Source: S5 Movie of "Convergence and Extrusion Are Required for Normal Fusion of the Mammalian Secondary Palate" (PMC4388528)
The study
The authors use confocal live imaging of cultured palate explants from E14.5 mouse embryos, with drugs and mouse genetics, to study how epithelial cells behave while the two palatal shelves fuse, and the role of actomyosin contractility.

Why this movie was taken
It is the drug-treated counterpart of an untreated anterior palate movie. The explant is K14-Cre; ROSA26 mTmG/+, in 10 µM Y27632, an inhibitor of Rho kinase (ROCK). Membrane-targeted GFP (green) marks epithelial cells in which K14-Cre has acted; membrane-targeted tdTomato (red) marks cells without recombination, chiefly mesenchyme. Single panel, anterior palate, one optical plane (Z1, 0 µm, oral surface). At the start of culture the shelves have adhered in the middle palate but not yet anteriorly. The printed clock runs from 0:00:00 to 19:36:18 (h:min:s) over 89 frames; the caption says one image every 15 min, which does not match exactly. Scale bar 20 µm.

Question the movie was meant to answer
With ROCK inhibited, how do the epithelial cells of the two shelves move and arrange themselves over time?

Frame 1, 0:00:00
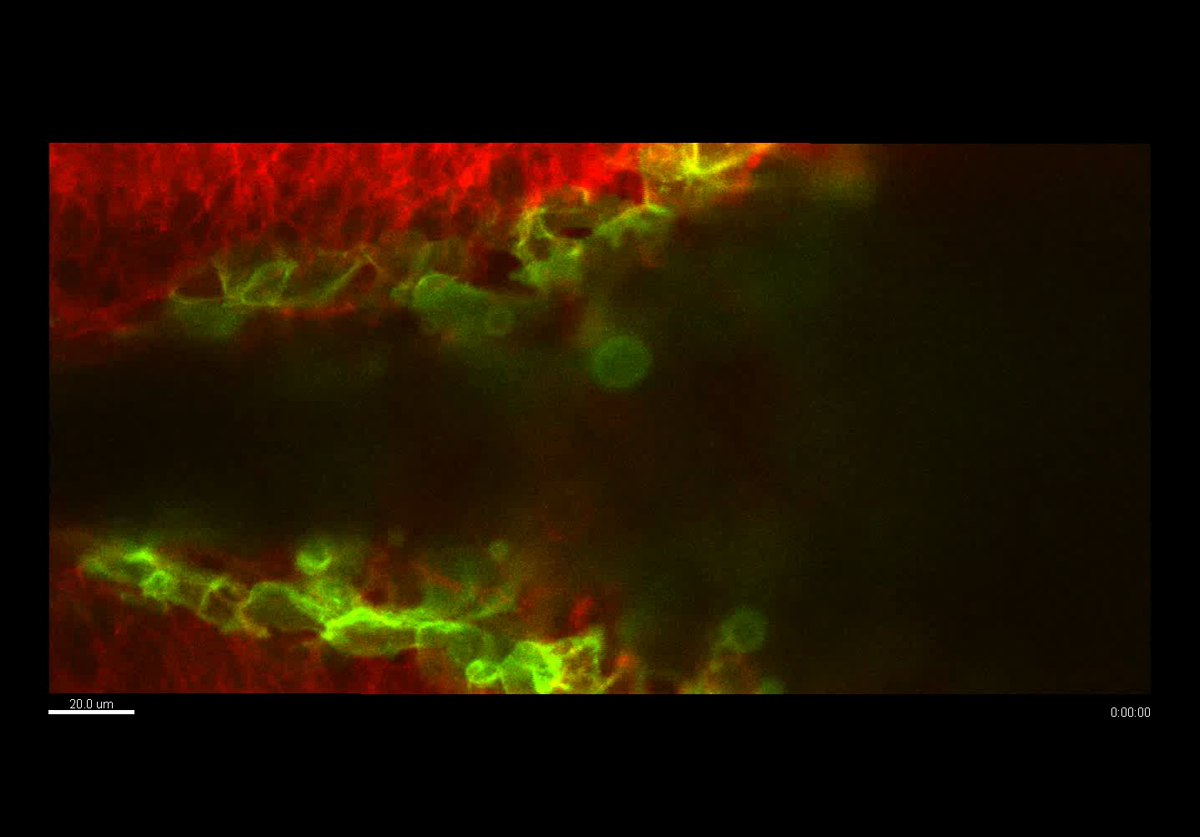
Two palatal shelves face each other across a gap, each with a mesenchymal core carrying membrane tdTomato and an epithelial covering marked by membrane GFP where K14-Cre has acted. In normal fusion, the medial edge epithelia meet, adhere and merge into a shared midline seam; that seam then thins, breaks up and is removed, leaving continuous mesenchyme. Merging two layers requires cells to exchange neighbours, and removing them involves displacement, extrusion and death. Actomyosin is a plausible motor for these movements: ROCK promotes myosin II contractility by phosphorylating myosin light chain and inhibiting its phosphatase. Y27632 therefore tests which steps need ROCK-dependent tension.

At this anterior level the shelves have not met. Roughly 45–55 µm separates the epithelia at the narrower end, and the gap opens widely toward the other, so the adhered middle palate probably lies beyond the narrow end. GFP-positive cells form a thin, uneven layer along each edge, some flattened along it and others bulging outward. Rounded GFP-positive bodies sit at or off the surface; they could be loosened periderm, extruding or dying cells, or blebs. tdTomato reaches the margin in places, suggesting incomplete recombination or gaps in the epithelium. One frame cannot show any drug effect yet.

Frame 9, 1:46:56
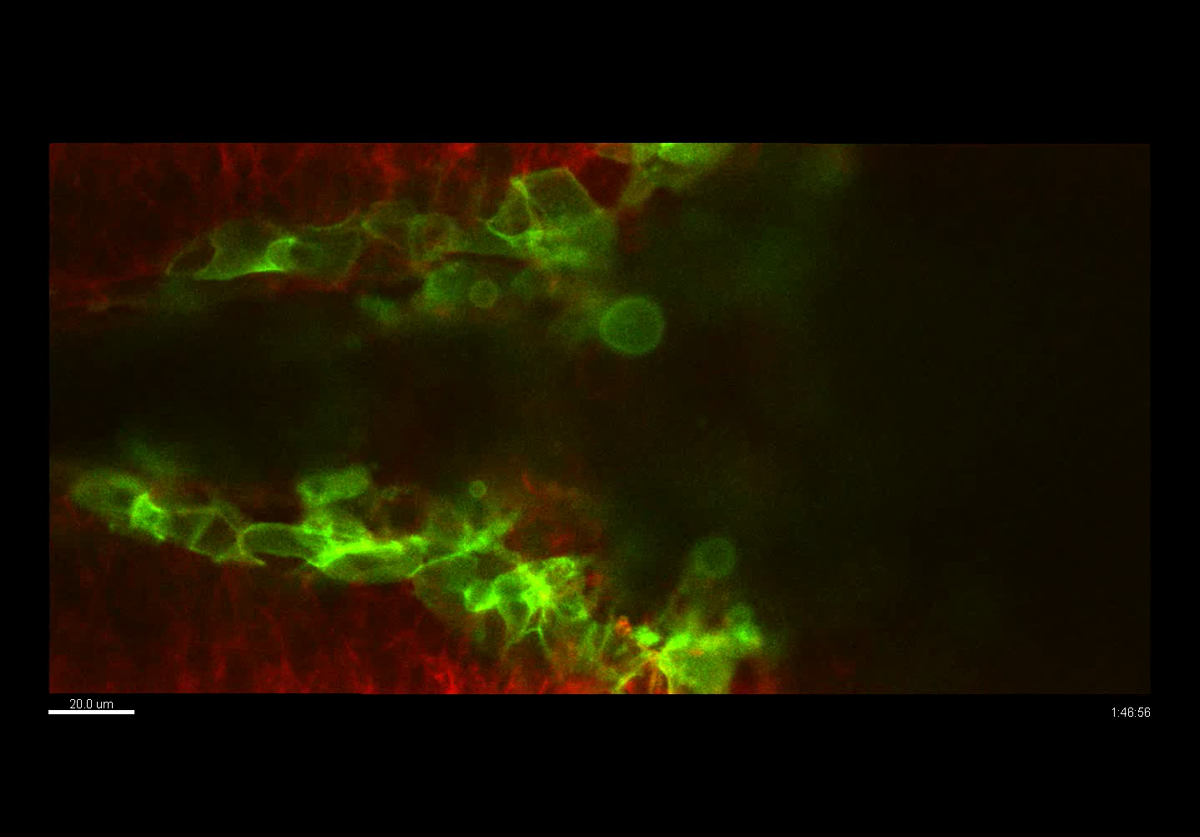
The two shelves draw closer, but their epithelia have not met: at the narrow end the gap falls from about 50 to about 40 µm. Both shelves drift the same way, the trailing one faster, so only this difference counts as approach. The cause could be mesenchymal expansion, pull from the adhered middle palate or settling of the explant; none can be separated here, but approach evidently continues in Y27632.

The epithelial cells meanwhile keep changing shape. On the trailing shelf, a rounded GFP-positive body at the surface becomes elongated along the edge, and a neighbouring cluster shows thin, branching processes toward the mesenchyme. In other cell types, ROCK inhibition favours such processes by impairing retraction, but that is only a possible explanation here without the untreated explant. On the opposite shelf, GFP-positive cells appear broader, though tissue shifting through the plane could contribute. The large rounded body there remains intact and moves with its shelf, suggesting it is attached rather than free-floating debris.

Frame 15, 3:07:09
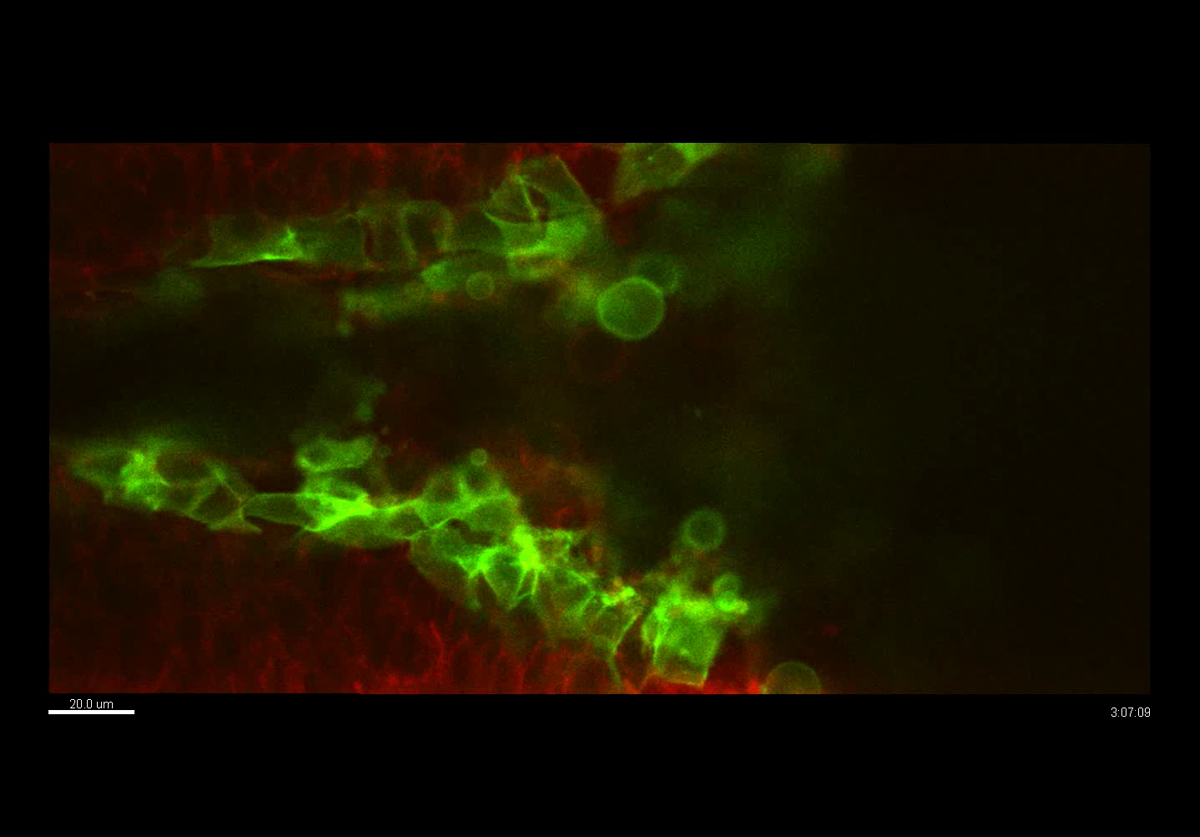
The shelves continue to approach without touching, the narrow-end gap falling from about 40 to roughly 35 µm, while the epithelium of the trailing shelf consolidates. Between its flattened cells and the branched cluster, GFP-positive cells broaden into a more continuous group of polygonal cells. Small dark spaces open between them; one then narrows almost shut while another persists, so contacts are being remodelled. A rounded lobe beside the cluster blends into its neighbours, while the processes toward the mesenchyme persist. Spreading and contact remodelling therefore continue in Y27632, possibly through actin-driven protrusion, although cells rising into this single plane would look similar.

Faint GFP-positive material now lies in the gap beyond the trailing shelf, and a strand on the opposite surface extends toward the narrow end. These could be periderm or early protrusions, but no bridge forms. The large rounded body stays intact with a smaller one now beside it, so there is no clear sign of clearance.

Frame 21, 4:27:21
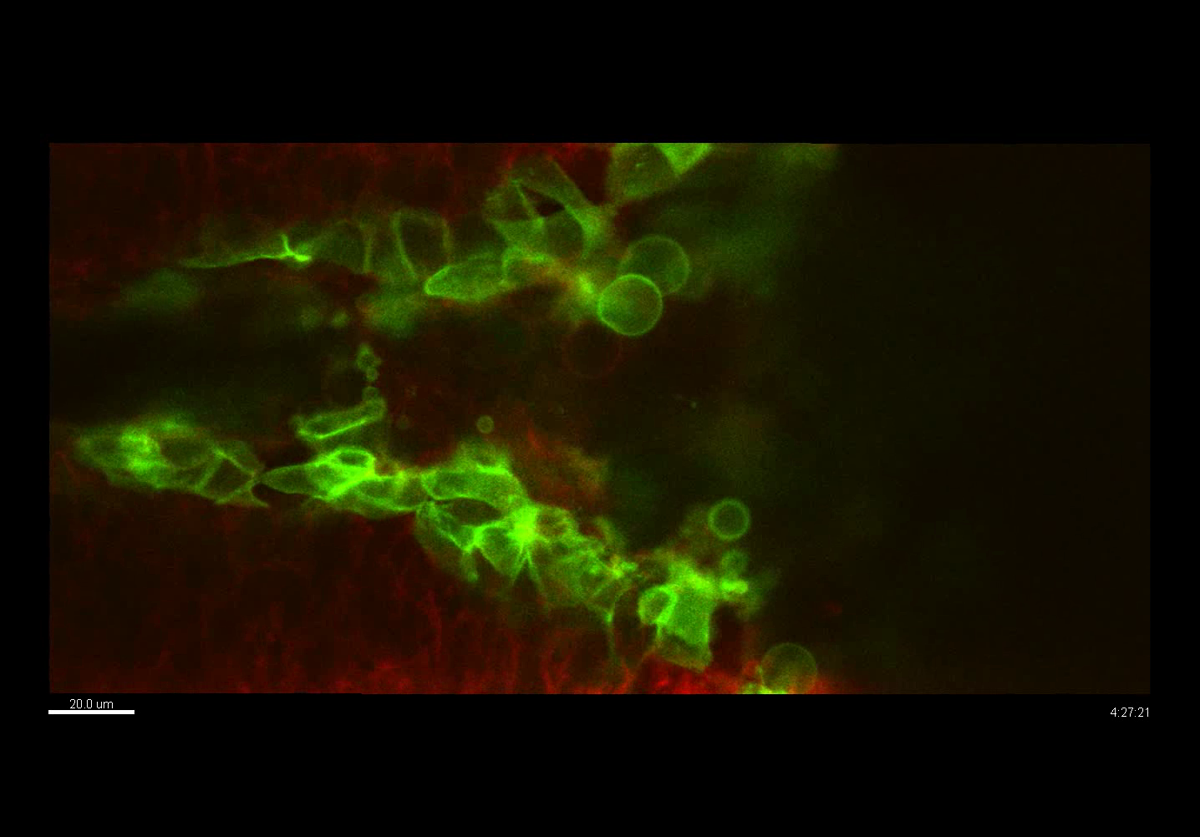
The trailing shelf keeps advancing in Y27632 while the opposite one now barely moves, so the epithelia draw closer without touching. A GFP-positive lobe on the advancing surface moves about 7 µm toward the gap, no farther than the cells behind it, while flattening into an elongated profile; its shelf carries it, rather than the cell crawling ahead. Beyond it, the faint material resolves into a chain of small rounded bodies reaching toward the other shelf, with no continuous cell contact. This could be a beaded protrusion or periderm fragments; focus drift may also reveal it.

Behind this front, cells stay joined, but the persistent dark space widens into a smooth lens. It may be a gap or an unlabelled cell. A small vesicle that has sat on a neighbouring bulge since the start is left free as the bulge subsides beneath it, by shedding or by the bulge leaving the plane.

Opposite, a superficial GFP-positive cell becomes sharply outlined, and the rounded body beside the large one enlarges, by swelling or by entering the plane. Contractile blebs elsewhere usually last minutes and need ROCK, so these hours-long bodies are more probably loosened or swollen cells.

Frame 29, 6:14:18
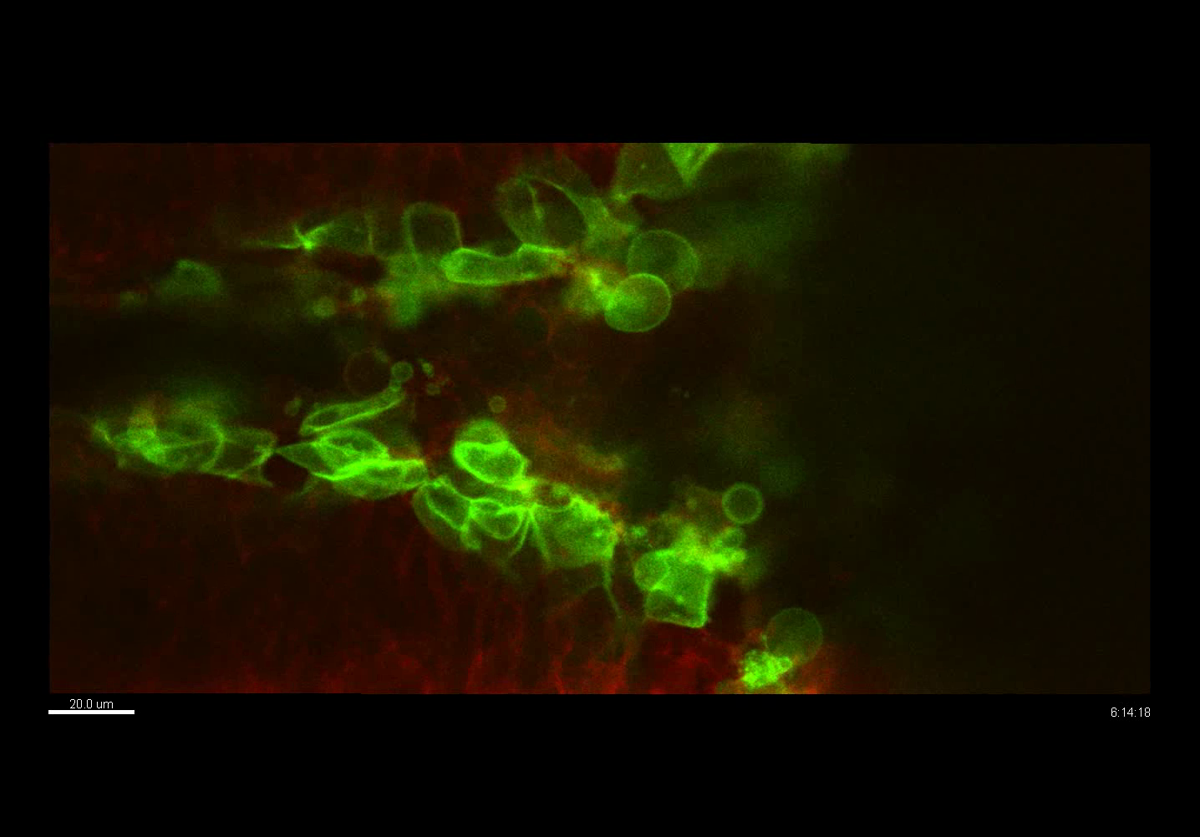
In Y27632 the advancing epithelium reorganises rather than bridging the gap. A superficial cell group on the trailing shelf rounds up into the gap, partly separating from the deeper row while staying joined at a bright junctional point; the former lens-shaped space is distorted between them. This could be early delamination of superficial cells or rearrangement within the layer. Further along, a ruffled patch becomes a smoother, broader cell, and its long process toward the mesenchyme persists.

The lobe facing the gap lengthens into a club-shaped cell. The beads beyond it shift sideways and scatter, now reaching less far across, which favours fragments or vesicles over a stable protrusion.

On the opposite shelf, a sharply outlined superficial profile lengthens along the edge from roughly 19 to 28 µm, but it does so as the boundary with an arched profile beside it fades. Two overlapping cells, or one cell bent through the plane, explain this better than a single cell spreading. The large rounded bodies persist. At the trailing shelf's wide end, a tight cluster of tiny GFP-positive granules beside a smooth round body comes into view; it may be a fragmenting cell or ruffled membrane, and no death marker decides. This end advances more than the narrow end, suggesting tissue rotation or bending, but no contact forms.

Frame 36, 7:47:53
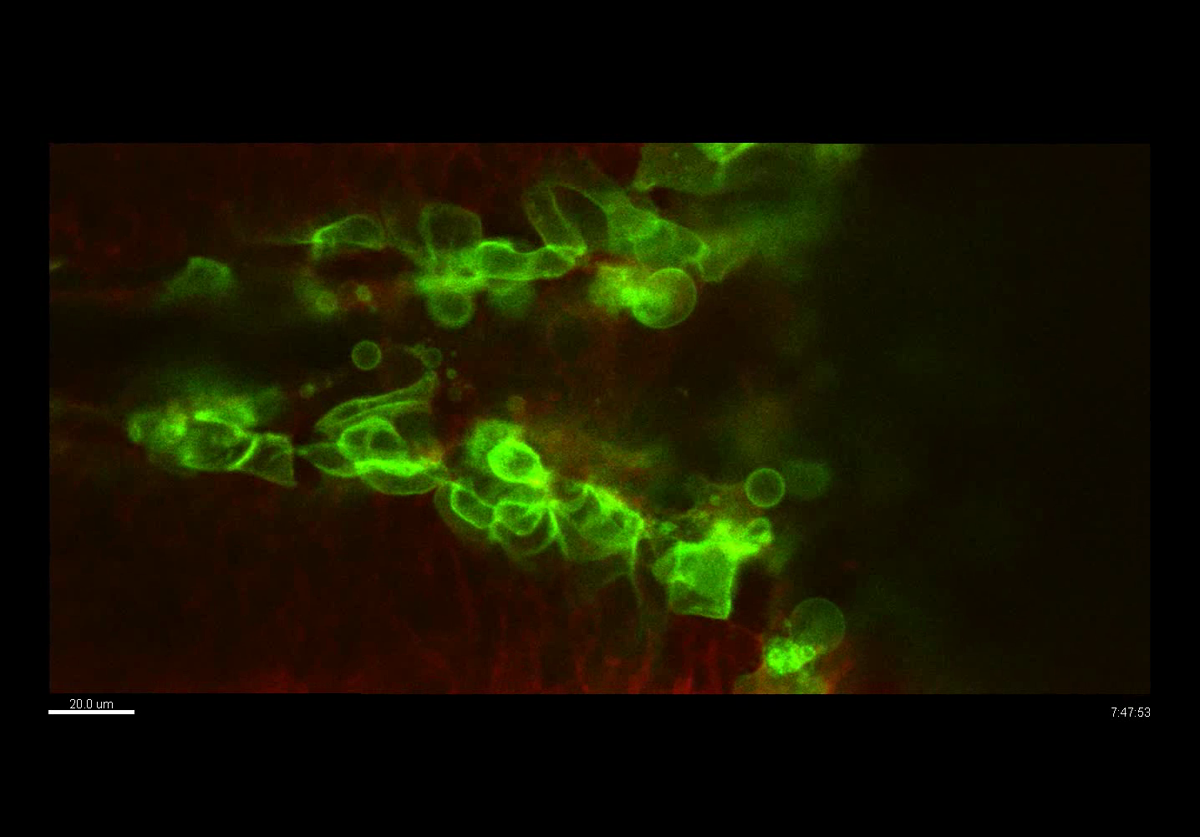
The closing of the gap nearly stalls in Y27632: both shelves mainly drift together along their edges and no contact forms. Epithelial cells still reshape individually.

On the opposite shelf, one of the two large rounded bodies, stable for hours, gives way within about half an hour to an angular profile continuous with its neighbours. If this is the same cell, it re-spread, which would weaken the earlier reading of loosened or swollen cells for this one; a neighbour entering the plane could also explain it. The other body stays round. Nearby, the elongated superficial cell becomes lobed, and a new rounded body bulges into the gap.

On the trailing shelf, the club-shaped cell broadens at its base while its tip still ends free. The dark space beside this group narrows almost shut. The superficial bright cell compacts from roughly 16 to 12 µm yet keeps its junctional tether, consistent with rounding before extrusion or with sinking from focus. Cell reshaping thus continues, perhaps through actin protrusion or residual myosin activity, without producing a bridge.

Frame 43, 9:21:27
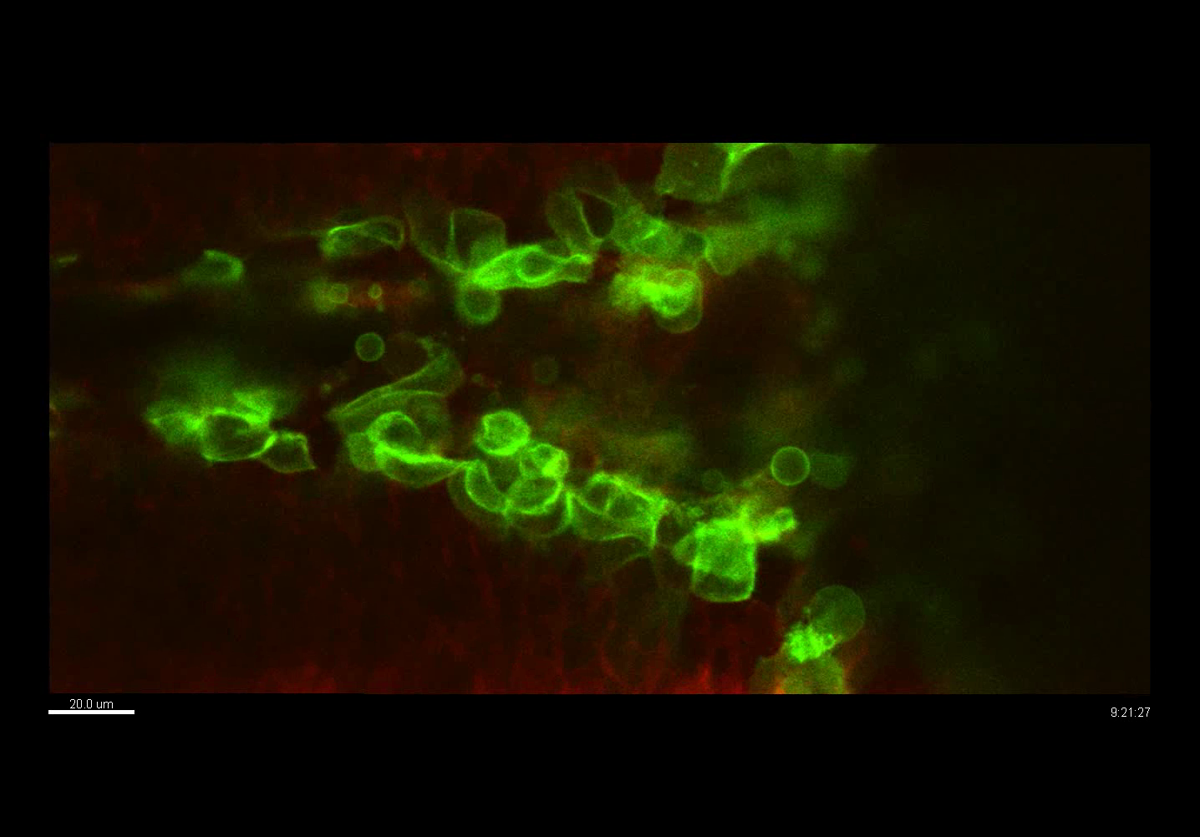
In Y27632 the superficial cells of the trailing shelf separate and round up, while the two shelves mostly drift together and remain unbridged. Two overlapping cells resolve step by step: the dimmer one emerges as a rounded cell about 11 µm across, touching the other almost at a point. The tethered bright cell instead shrinks and settles against the deeper row. My earlier reading of it as rounding before extrusion is therefore weakened; it may be reinserting, although shrinkage or leaving the plane could look similar.

Continuity along this epithelium also loosens. A pointed cell end that nearly reached the neighbouring group withdraws and rounds, leaving several micrometres without GFP, unless unrecombined cells fill the space. The long process toward the mesenchyme fades or shortens, while the club-shaped cell fans out at its free tip.

On the opposite shelf, the remaining large rounded body gradually flattens and loses its spherical outline, possibly deflating or re-spreading. Cells thus keep reshaping, probably through altered adhesion and cortical tension, but without building a seam.

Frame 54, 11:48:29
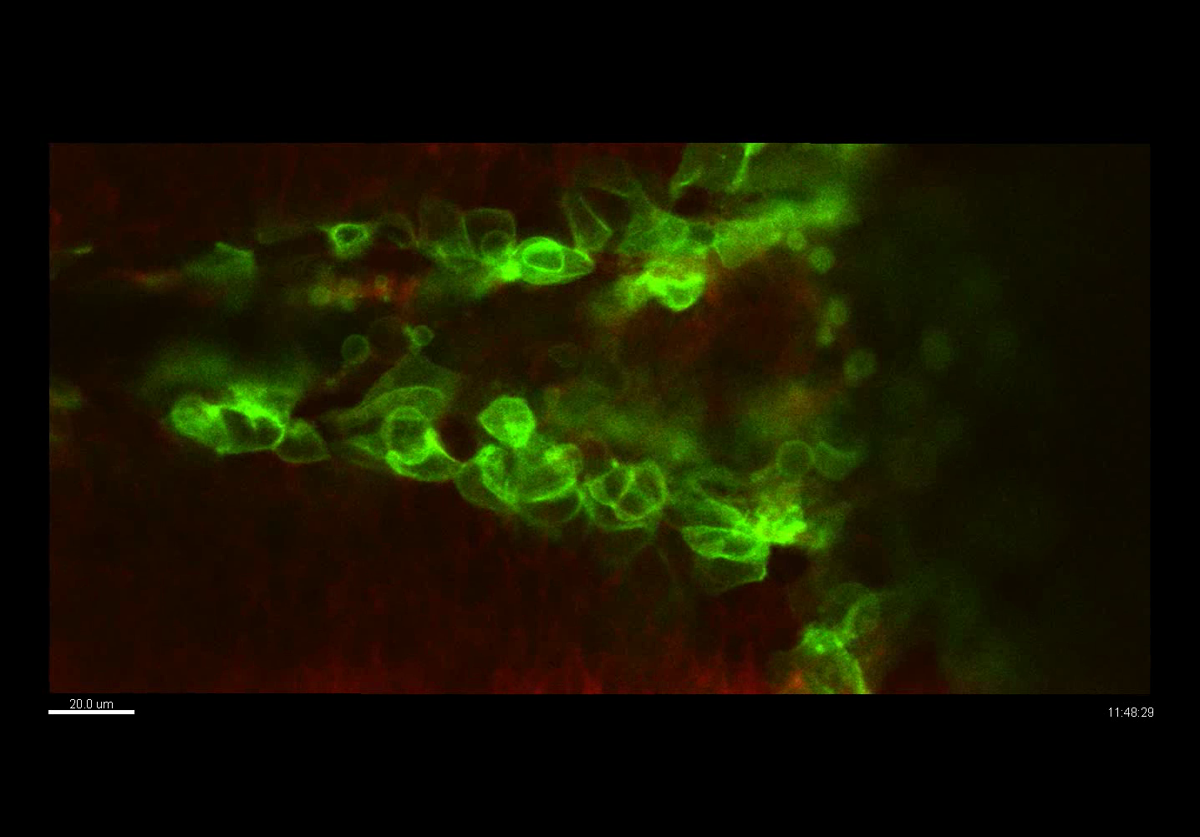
In Y27632 the trailing epithelium compacts locally, while the two shelves remain apart. A loose, angular group of cells draws together into a rounded rosette with junctions meeting inside it, shortening from roughly 23 to 19 µm. Compaction without ROCK could reflect adhesion or residual myosin activity. Next to it, a block-like cell tapers and flattens along the edge.

The rounded superficial cell stays spherical for most of the interval, then becomes angular and broadens its contact with the deeper row. This weakens a reading of it as committed to extrusion. The break with the neighbouring group also nearly closes, so the loosening I described was at least partly reversible.

On the opposite shelf, the large body loses its domed lobe and the newer bulge fades from view, by retraction or leaving the plane. A ring within a spindle-shaped cell rounds up; overlap or a vacuole seems likelier than entosis, which usually needs ROCK. Cells thus rearrange within each shelf without building a shared seam.

